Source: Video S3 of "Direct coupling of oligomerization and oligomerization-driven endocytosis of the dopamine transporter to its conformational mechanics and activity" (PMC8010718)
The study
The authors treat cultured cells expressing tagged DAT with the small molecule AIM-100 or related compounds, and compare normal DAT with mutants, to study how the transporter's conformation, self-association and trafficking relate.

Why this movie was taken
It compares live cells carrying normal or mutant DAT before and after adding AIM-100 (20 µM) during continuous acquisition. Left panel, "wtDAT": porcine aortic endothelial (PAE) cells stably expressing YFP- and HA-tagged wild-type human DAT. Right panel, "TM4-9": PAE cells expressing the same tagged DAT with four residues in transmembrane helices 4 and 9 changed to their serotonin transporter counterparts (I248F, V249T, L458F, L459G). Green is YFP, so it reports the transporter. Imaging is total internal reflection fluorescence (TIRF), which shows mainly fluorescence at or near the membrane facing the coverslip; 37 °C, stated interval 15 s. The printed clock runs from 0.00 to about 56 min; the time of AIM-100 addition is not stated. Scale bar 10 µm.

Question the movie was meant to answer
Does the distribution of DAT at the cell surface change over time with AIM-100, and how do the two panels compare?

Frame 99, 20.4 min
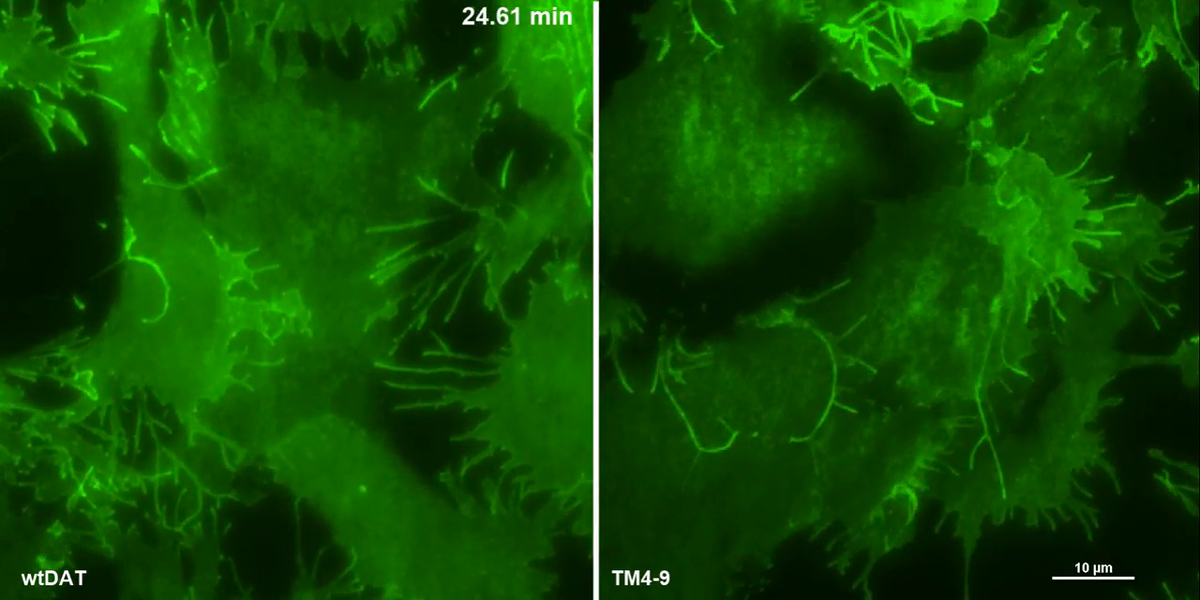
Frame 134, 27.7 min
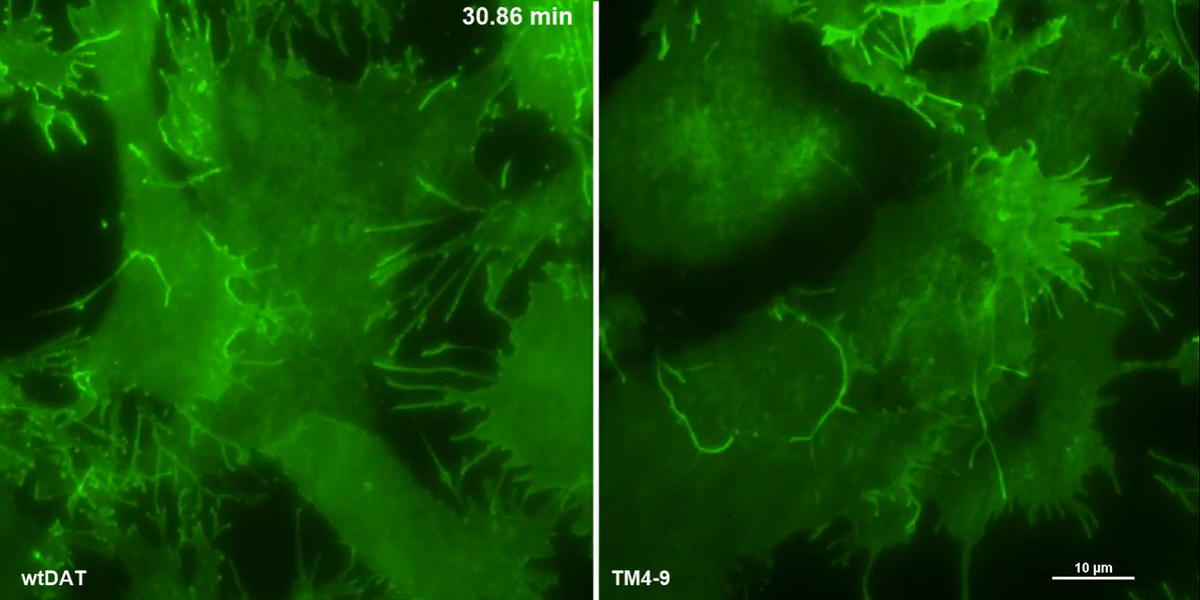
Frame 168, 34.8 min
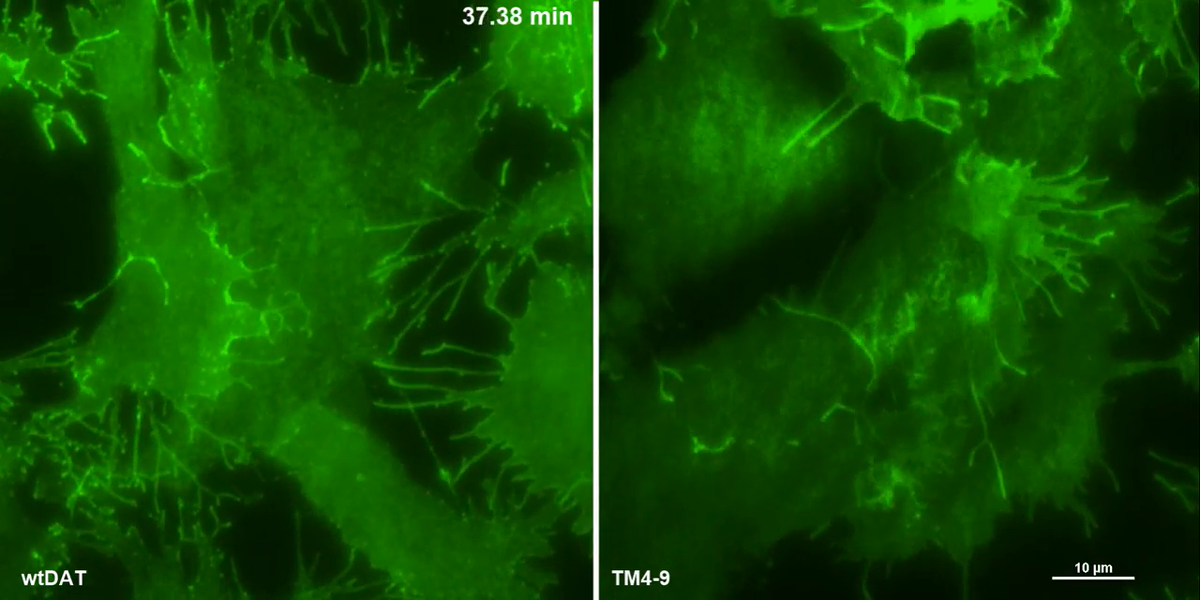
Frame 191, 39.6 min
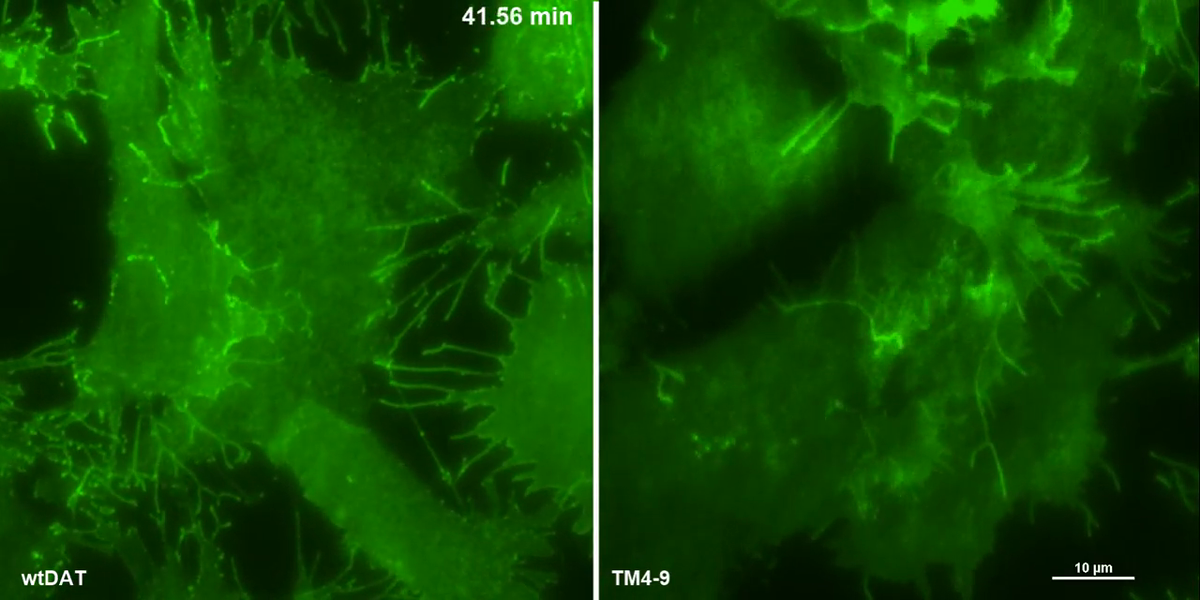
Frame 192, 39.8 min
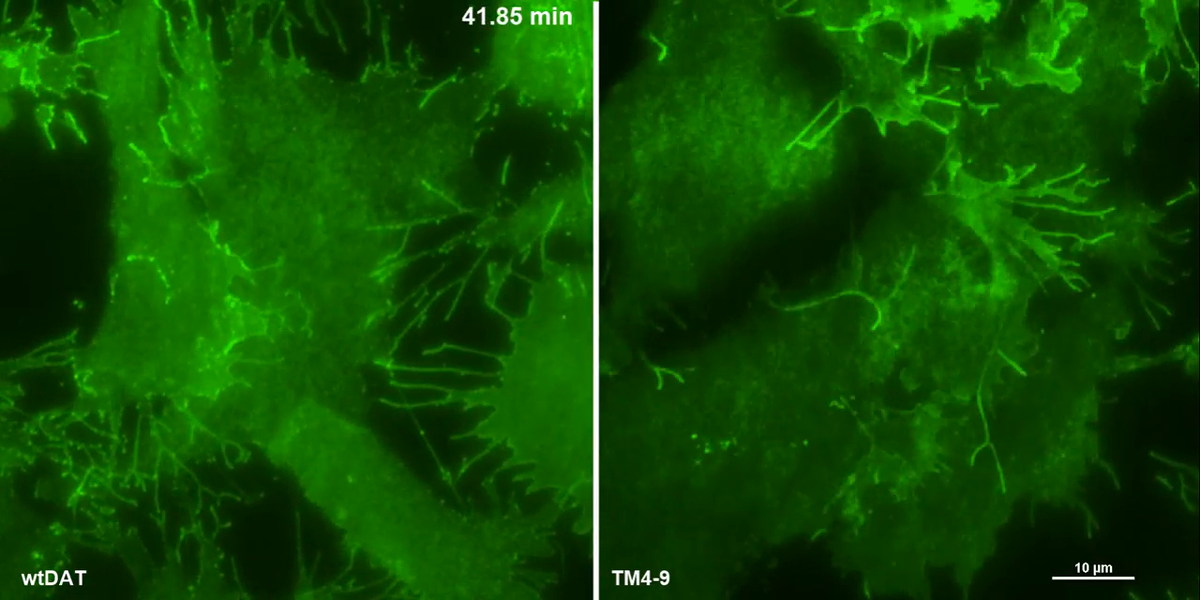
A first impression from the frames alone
Wild-type DAT roughly doubles its compact spots while the near-coverslip pool hardly shrinks. Seen: spots are steady until about 24 min on the clock, roughly double by about 47 min, then level off; diffuse signal still dominates. Total signal falls only about 3% from 6.3 min. Known: in earlier work AIM-100 raises DAT oligomers and endocytosis. Inference: the visible change is mainly local regrouping near the membrane, with little net removal. The small fall is odd, because bleaching and endocytosis should both lower it; cell spreading or recycling may be refilling the zone.

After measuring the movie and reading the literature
Drug-induced transporter spots appear as already reported
In one field of drug-treated cells, bright spots of the normal dopamine transporter roughly double at the underside, a response the same laboratory had already shown and counted, while the nearly steady overall brightness cannot show whether transporter left the surface.

No vehicle movie exists here and the time of drug addition is unmarked, so the cause of any change in this movie is not tested by the movie itself.

The dopamine transporter normally spreads over the cell surface and its filopodia. AIM-100 is known to make it self-associate, cluster and be internalised. The first reader saw compact spots double in wild-type cells while total near-coverslip signal hardly fell, and inferred local regrouping, perhaps with refilling.

The spots are real. In one wild-type field the count rises 1.8-2.9 fold in 12 of 12 detector settings, in 48 of 55 tiles and 6 of 7 regions; the right-hand cell shows no rise. The same detector on inverted images stays flat, added noise changes little, and planted spots are not found more easily late. A 1.4-fold gain alone would raise fixed-threshold counts about 1.5 fold, but a gain-independent count still rises from 46 to 113. Focus is stable. One process beads and breaks, yet off-process spots also double. The mutant shows no net rise, 22 of 43 tiles up, but is defocused for part of the movie.

The steady total is weak evidence. Background brightens, and with it subtracted the signal falls 8-11% depending on the hole used. Occupied area shrinks, against net spreading. Spots carry under 1% of the signal, so regrouping and removal cannot be told apart. The authors note ER fluorescence here. Their biotinylation puts surface/total DAT near 20% of vehicle after 2 h, so substantial removal does occur later.

Puncta also increase in both AL4 lattice light sheet movies, with mean signal falling. Their legend labels and Fig. 9B disagree over which is wild type.

The finding is known. Fig. S5 shows this field before and 60 min after AIM-100. The nearest paper, the same laboratory's 2018 eLife study, counted spots in nine TIRF sequences: a maximum at about 10-20 min, then decline, with clusters forming in filopodia. What differs is a plateau and more persisting diffuse signal in one field; that is not enough to call new. A vehicle movie with marked addition and surface-only HA labelling would settle it.

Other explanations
1. Focus change: rejected for wild type; real in the mutant, frames about 130-191.
2. Gain, rescaling or noise making spots: noise rejected; a 1.4x gain could give about 1.5x, but the relative count still rises 2.5x and planted-spot recall does not improve. About 5% as the main cause.
3. Process beading only: minor contributor; off-process spots also double. About 10%.
4. Spontaneous or light-induced change: needs a vehicle movie, not available; the mutant panel argues against it but is other cells, partly defocused. About 10%.
5. All spots are endosomes: not separable; the 2018 paper reports both lasting (about 35% over 1 h) and transient spots. Mixture likely.
6. Refilling by spreading: against, occupied area falls. Refilling by recycling: no evidence here; the 2018 abstract says endosomal accumulation without significant recycling, although its recycling assay text says AIM-100 does not block recycling as such. About 10%.
7. Video rescaled or bleach-corrected so the mean stays flat: dark area x1.4 and wild-type noise up about 25-30% fit; the second wild-type hole rises only about 1.1x and mutant dark areas stay flat, which do not. Undecided.

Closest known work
Nearest: PMC5896956 (eLife 2018), opened by passages. Same cell type, drug, dose and TIRF; spots counted in nine sequences; maximum at about 10-20 min, gradual decline over the next 30 min; clusters within filopodia; 'almost complete clustering' in planar membrane; TIRF pool small relative to cell total. Left as different: in this one field a later rise (if the drug went in during the early clock gap), a plateau, and much diffuse signal left. With addition unmarked, none of this is established as new.
PMC8010718 (source), opened: Fig. S5 shows it, no count.
PMC8100069 (commentary), opened by passages: restates clustering and endocytosis.
PMC5511133, PMC5622129: abstract openings only; filopodial targeting and nanodomains, not this response.

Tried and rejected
Focus, noise and improved detectability as causes of the wild-type rise. Process debris as sole cause. Net spreading as refill. Mutant frames about 130-191 as a control (defocused). Tests for hidden bleach correction were inconclusive; the noise part of a check failed and was redone in a check. The detector misses most dim spots (planted 20-level: 34 and 29 of 200), so counts are relative. Vehicle comparison and surface/endosome separation could not be run.

